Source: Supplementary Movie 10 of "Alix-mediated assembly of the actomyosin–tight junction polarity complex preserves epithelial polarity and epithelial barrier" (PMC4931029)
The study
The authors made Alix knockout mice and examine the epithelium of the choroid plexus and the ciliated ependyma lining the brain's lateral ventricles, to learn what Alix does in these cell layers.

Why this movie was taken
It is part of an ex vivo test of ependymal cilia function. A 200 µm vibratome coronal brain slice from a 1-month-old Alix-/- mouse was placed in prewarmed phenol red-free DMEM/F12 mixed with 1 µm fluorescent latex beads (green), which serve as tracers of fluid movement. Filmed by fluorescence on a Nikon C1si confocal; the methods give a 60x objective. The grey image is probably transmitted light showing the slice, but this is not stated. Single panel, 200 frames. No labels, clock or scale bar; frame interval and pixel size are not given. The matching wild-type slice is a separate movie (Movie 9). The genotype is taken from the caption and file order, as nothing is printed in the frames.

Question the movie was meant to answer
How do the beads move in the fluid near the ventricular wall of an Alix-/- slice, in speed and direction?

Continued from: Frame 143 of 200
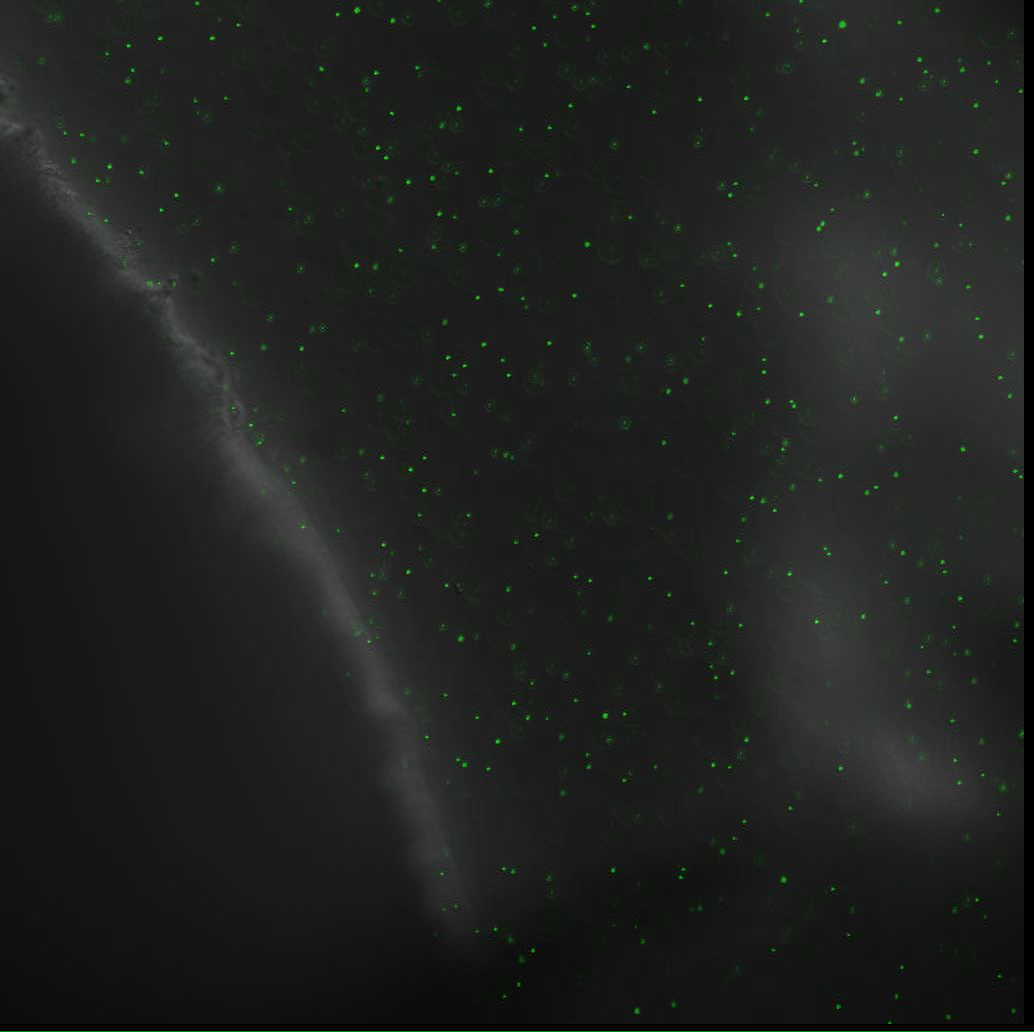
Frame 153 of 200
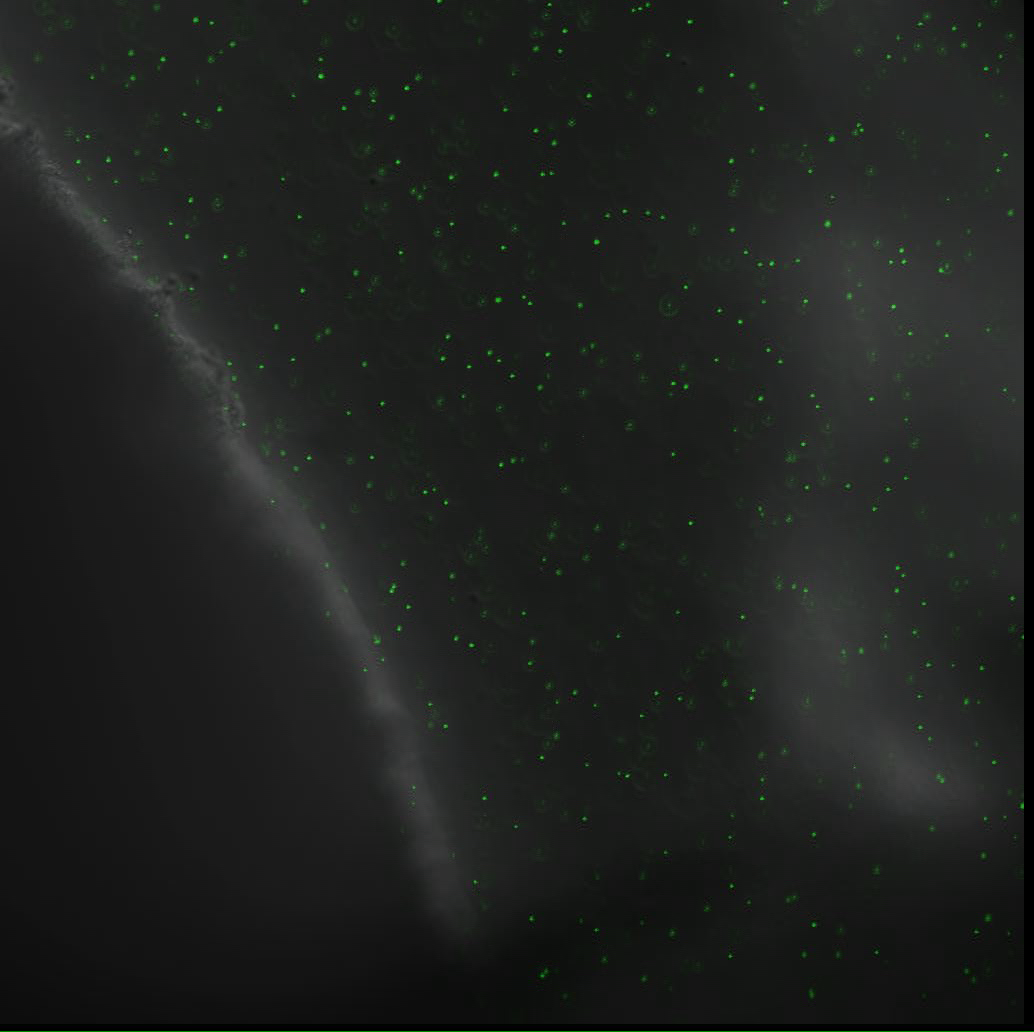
The fluid beside the Alix-deficient ependyma keeps its slow, split drift, and a bead close to the smoother wall again gains no speed from being there. That bead starts roughly seven bead diameters off the wall, just above the tip, and moves about six along the wall and slightly away from it. A bead over the lower blurred tissue travels about as far, and the large clump near the tip's level eight or nine, all in even steps.

If beads appear near their true 1 µm size, the near-wall bead lies about one ciliary length from the surface (about 9 µm in mouse lateral-ventricle ependyma, PMC10924229). Vigorous aligned strokes should carry it faster than distant fluid, so their absence here looks more likely, unless it lies at another depth. Weak or misaligned beating remains possible.

Upper mid-fluid beads continue their turn toward the tip, by about one diameter, and those by the ragged wall shift one to three. Farther up, beads continue the opposite way by four or five and somewhat faster than before, and the bright object among them probably blurs into a ring, which fits convection with vertical movement.

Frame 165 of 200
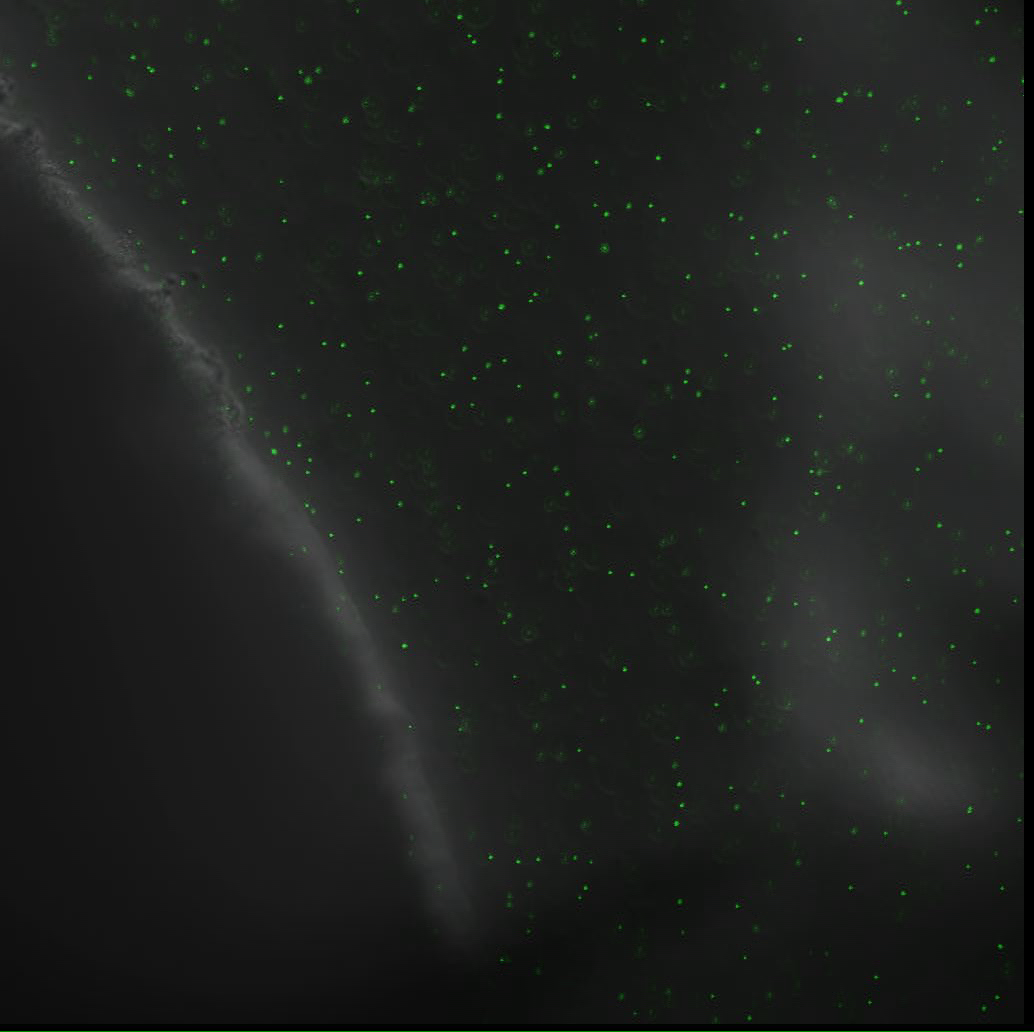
The Alix-deficient ependyma gives nearby beads no visible boost, and a row that comes into focus just off the smoother wall's end shows this unusually well. The row runs outward from the wall, with its traceable beads lying roughly 10 to 25 bead diameters away. Over the last six frames it moves about five diameters past the tip and outward in even steps, staying nearly straight. A jet from strong aligned cilia should push its wall end ahead, while strong wall drag should hold that end back; neither is evident at these distances. Closer in, beads at the upper smoother wall manage only two or three diameters in 12 frames, while mid-gap beads at the tip's level go about eleven.

A mid-gap cluster travels about as far and the same way as the row over those frames, so both probably share a bulk outflow around the free wall, such as convection. Weak or misaligned beating at the surface could still be hidden.

Upper mid-fluid beads again shift only one or two diameters, as do those beside the ragged stretch. Beyond the upper blurred tissue, a bright group moves six or so the opposite way, so the split flow holds and has strengthened at that end.

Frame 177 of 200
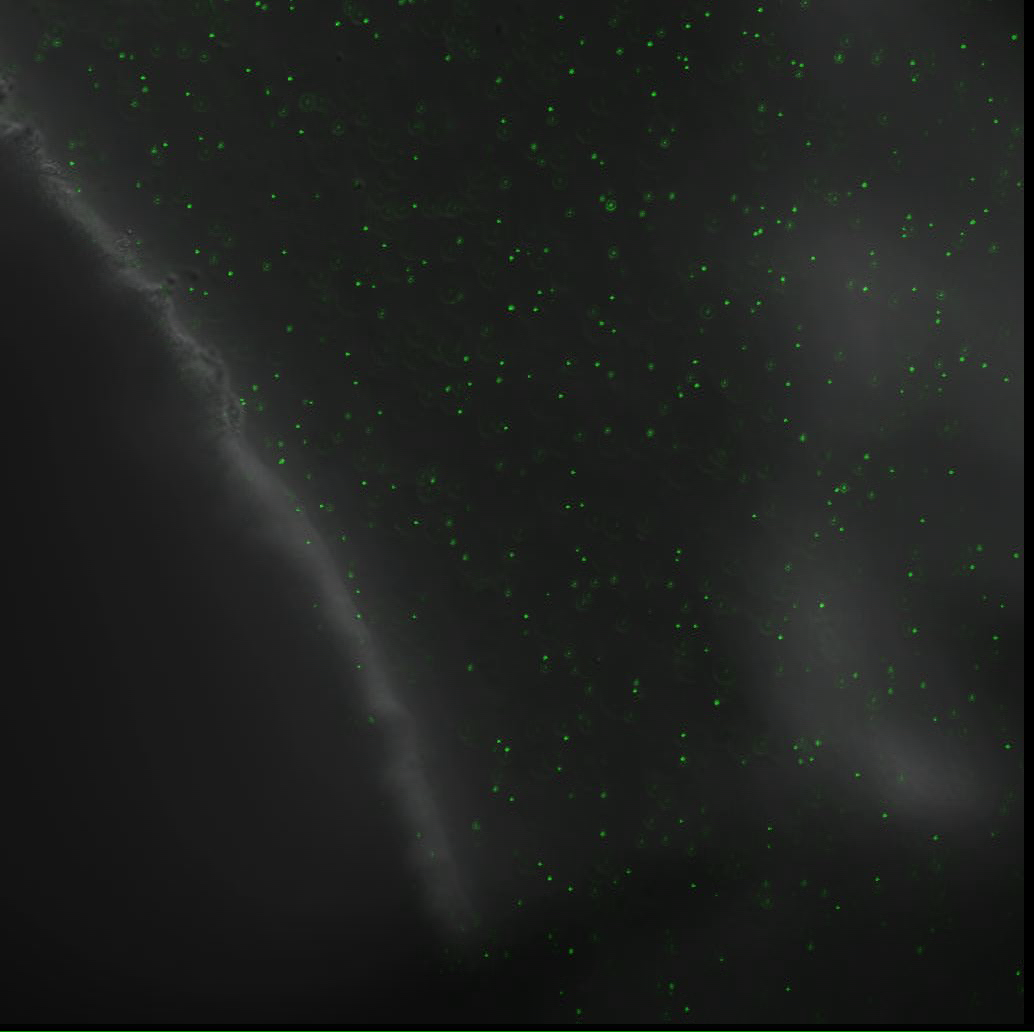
The fluid beside the Alix-deficient ependyma is still carried by a slow bulk drift, again quickest in the gap rather than beside the wall. A ringed, probably clumped object in mid-gap sharpens to a bright point and moves about ten or eleven bead diameters past the tip and outward, in nearly even steps. A ringed bead closer to the smoother wall also sharpens but moves only about six, and many beads hugging that wall's upper part go just one or two. The tissue keeps its focus, so the ringed beads changed depth, as expected if convection has a vertical component. Their different depths weaken the speed comparison, but it offers no sign of a strong ciliary stream.

Beads in upper mid-fluid shift about two diameters or less. Beside the ragged stretch one bead does not move at all, not even by Brownian jitter, so it is caught on the tissue; it also shows no wobble, so no beating cilium is visibly shaking it. Beyond the upper blurred tissue, beads continue the opposite way by about six. Weak or misaligned beating remains possible.

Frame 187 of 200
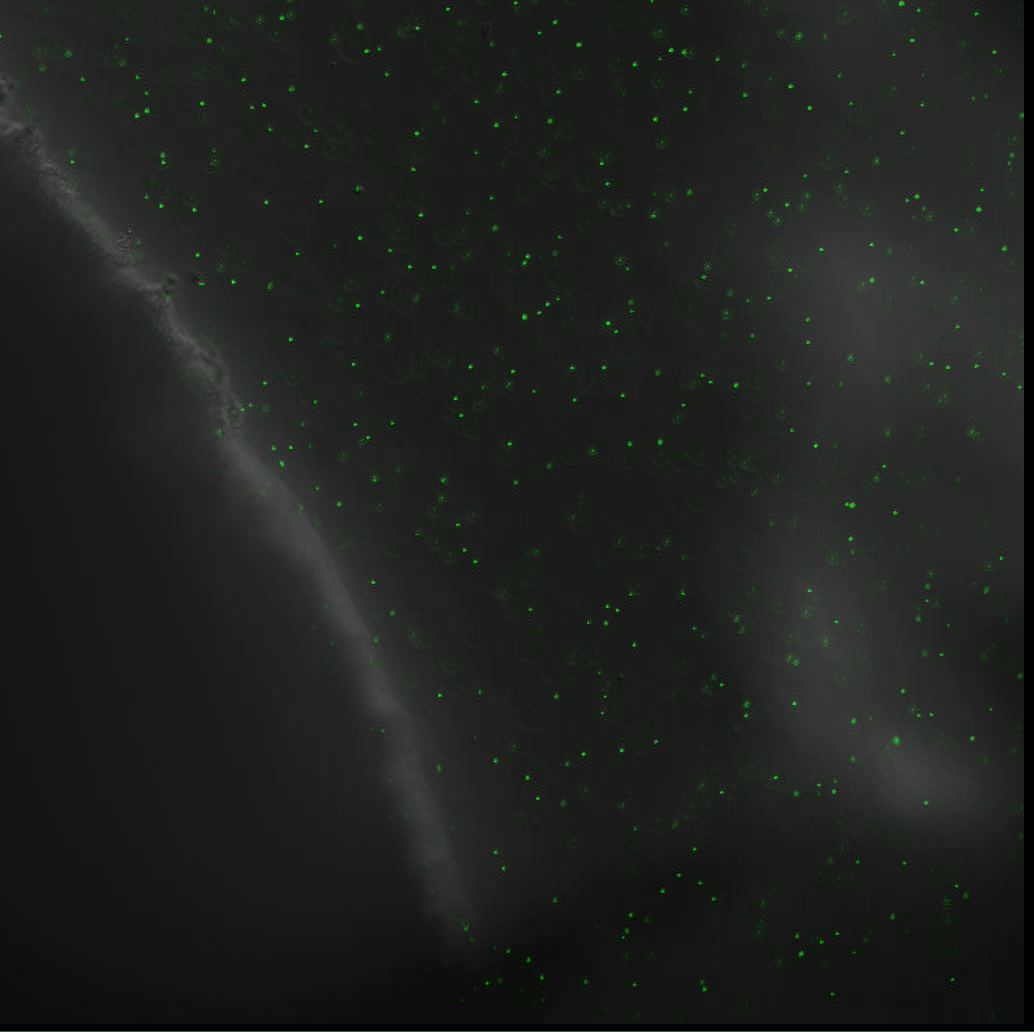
The fluid beside the Alix-deficient ependyma still drifts slowly and unevenly, and one side of the ventricle now gives a cleaner measure of how flow builds toward the tip. Over the lower blurred tissue, a small group of beads travels about seven bead diameters past the tip's level and outward in fairly even steps. Farther up the same tissue, a ringed object moves only about three the same way as it sharpens into a bright pair. Recognisable groups in upper mid-fluid shift one to three, mostly away from the wall, and beads along the ragged wall one or two, with one still caught in place. Higher still, beads beyond the upper blurred tissue creep about six the opposite way.

Fluid that parts and quickens in both directions fits slow spreading from another depth, probably convection; the ringed object's sharpening while the tissue holds focus agrees.

Nothing here suggests a strong, aligned ciliary stream. Beads near the upper smoother wall go only about two diameters toward and away from the tip's side, while the gap near the tip covers about nine, so any beating there must be weak or poorly coordinated.

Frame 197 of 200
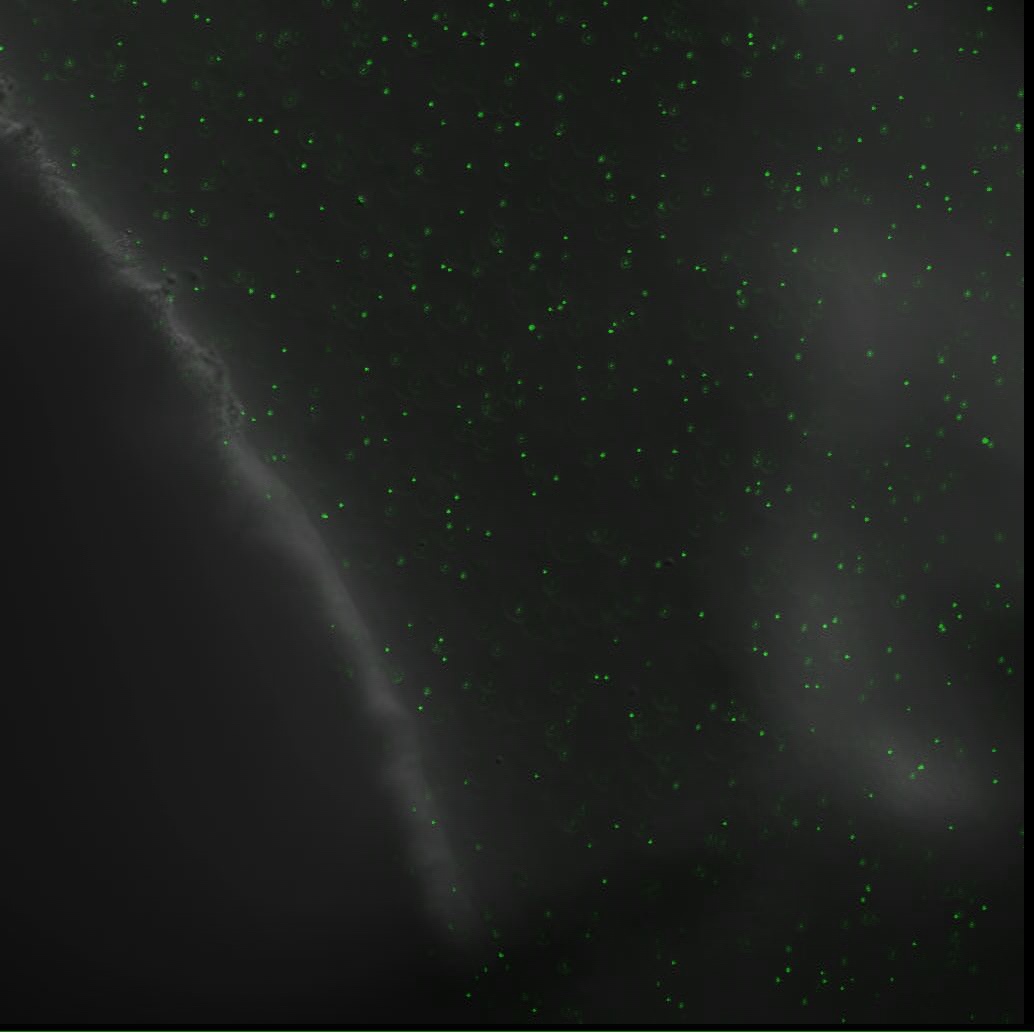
By the end of the movie, the Alix-deficient ependyma has shown no fast, coherent stream along its wall, and the fluid keeps its slow, graded drift. Over the lower blurred tissue, a bright clump and a bead farther up travel several bead diameters past the tip's level and outward in fairly even steps, about six for the clump. Beads in upper mid-fluid and along the ragged wall shift only about one to three. In mid-gap, a ringed pair sharpens while moving just a couple of diameters over the last five frames, again suggesting movement through depth. The clump parts into two points, so its beads were only loosely associated. Beyond the upper blurred tissue, beads move about six the opposite way, faster than in the first part of the movie.

This favours slow convection over strong, aligned ciliary transport. Near the upper smoother wall beads go only one or two diameters, while fluid in the gap at the tip's level goes seven or eight, so that surface gives no lead; weak or misaligned beating remains possible. Attributing the absent stream to Alix loss rather than slice damage needs more slices and resolved ciliary beating.

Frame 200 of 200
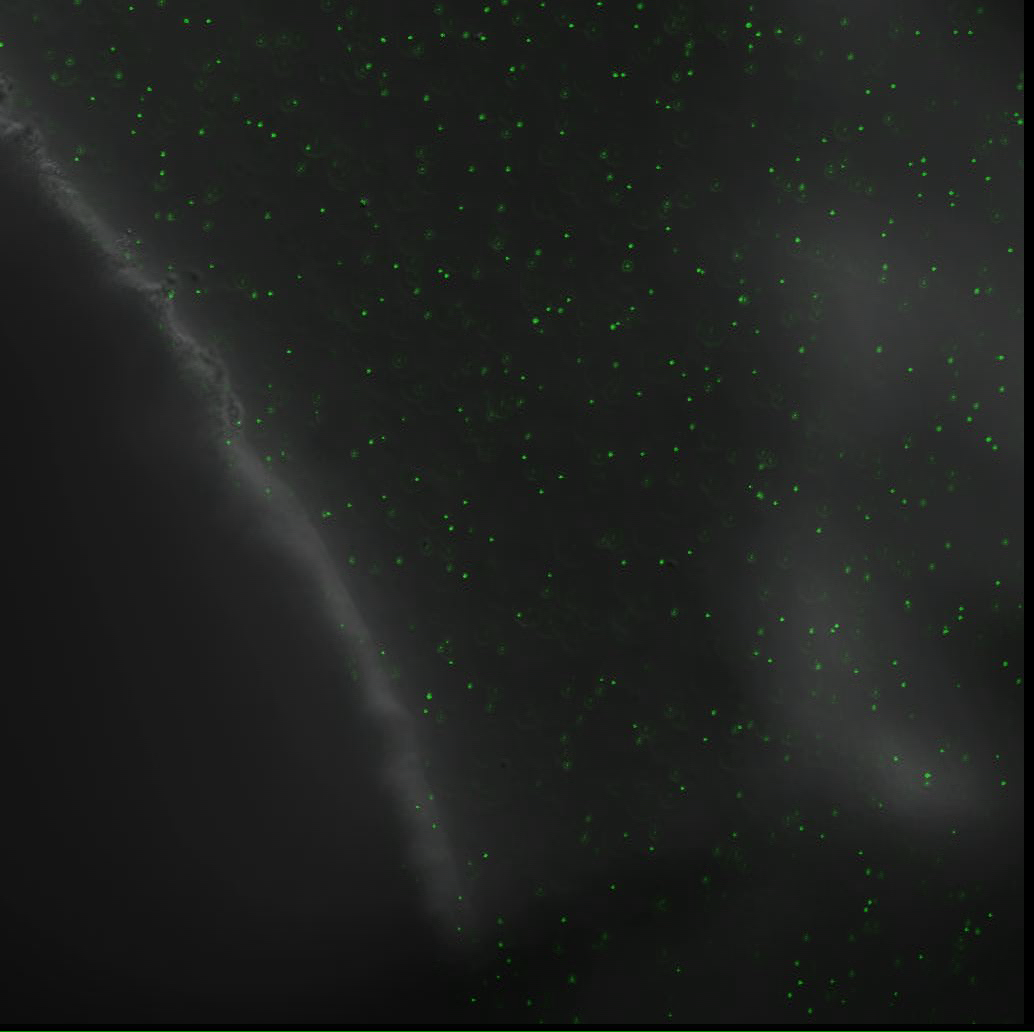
The Alix-deficient ependyma drives no visible fast stream up to the last frame, and the slow fluid around it still divides in two. Beyond the upper blurred tissue, one bead creeps about three diameters back up the ventricle in even steps and its neighbours about two. Toward the tip, the clump over the lower blurred tissue and beads in the gap move about two diameters outward and past the tip. Beads between these regions barely move or shift sideways, as fluid spreading from another depth would carry them; convection remains the probable driver.

Along the smoother wall, beads at its upper end shift by no more than Brownian jitter in so few frames, and those lower down move only about one diameter, no faster than distant fluid. One bead beside the ragged stretch is still held in place without wobble. Strong aligned transport at this surface therefore looks unlikely. Weak or misaligned beating remains possible, and linking it to Alix loss requires comparison with wild-type slices.

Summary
In healthy ependyma, tufts of motile cilia with aligned strokes push cerebrospinal fluid along the ventricular wall, fastest close to the cells. In this Alix-deficient slice, no fast wall stream appeared at any point from frame 1 to 200. Beads beside the ragged stretch usually shifted only one to three diameters per 8–12 frames. A steady outflow past the free tip was present from the first frames, at roughly six to nine diameters per 8–12 frames and up to eleven in mid-gap (122–133, 165–177). Beads near the lower smoother wall and tip went the same way at about 60–65% of the along-wall speed of fluid farther out, so the surface layer lagged rather than led. High up, beads moved the opposite way in every interval, roughly doubling in speed by the end. From about frame 133, beads in the quiet middle turned from creeping toward the wall to drifting toward the tip. Many beads changed focus while the tissue did not, so flow or settling also moved them through depth. Slow convection is the probable main driver. The outflow did not run down, so leftover stirring is unlikely. Cilia were never resolved, and weak or misaligned beating could persist.

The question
Beads near the Alix-deficient wall move slowly. Along the ragged stretch they nearly stand still. Toward the tip they drift steadily past it and outward, sharing the direction of fluid across the gap but trailing it close to the wall. Frames 1–13, 89–111 and 165–177 show this best. The frame interval and scale are not given; if beads appear at their true 1 µm size and diffuse freely, their jitter suggests about 0.2 s per frame, hence an outflow near 5 µm/s and under about 1 µm/s along the ragged wall. For comparison, fluid near beating ependymal cilia in a rat explant moved at 22 µm/s (PMC10442439). In the companion wild-type movie, beads near the wall often smear into streaks along it within single frames (roughly one in eight, against one in fifty here), and free beads cannot be followed from frame to frame. That fits a brisk wild-type stream missing here, although exposure and frame interval may differ. The authors' companion movie of Alix-deficient cilia shows cilia that are present and changing shape, captioned as beating asynchronously, which favours poorly coordinated strokes over absent cilia. One slice per genotype cannot exclude cutting damage.

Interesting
First, the fluid parts around a nearly still zone throughout, spreading within the plane in every part of the movie, so it must be supplied from another depth. I am confident of the split, less of its cause: convection or cilia out of view. The later shift of the still zone favours a wandering bath flow. Three-dimensional tracking, sealed temperature control and a fixed slice with dead cilia would test it.

Second, the ragged and smoother stretches differ in surface and nearby drift. Ependymal damage could vary locally, from Alix loss or cutting, or geometry alone could set the drift. Confidence in a biological difference is low. Staining cilia, basal bodies and junctional actin in the same slice, beside wild-type slices, would help.

Third, one bead beside the ragged wall stayed fixed late in the movie (clearly 165–200), without the jitter of free beads or any visible wobble. It is probably caught on mucus, debris or tissue, or on cilia that are not beating. Some beads also stick to the wild-type wall, so sticking alone says little. High-speed imaging of cilia with nearby beads could show whether cilia are still, absent or beating without alignment.

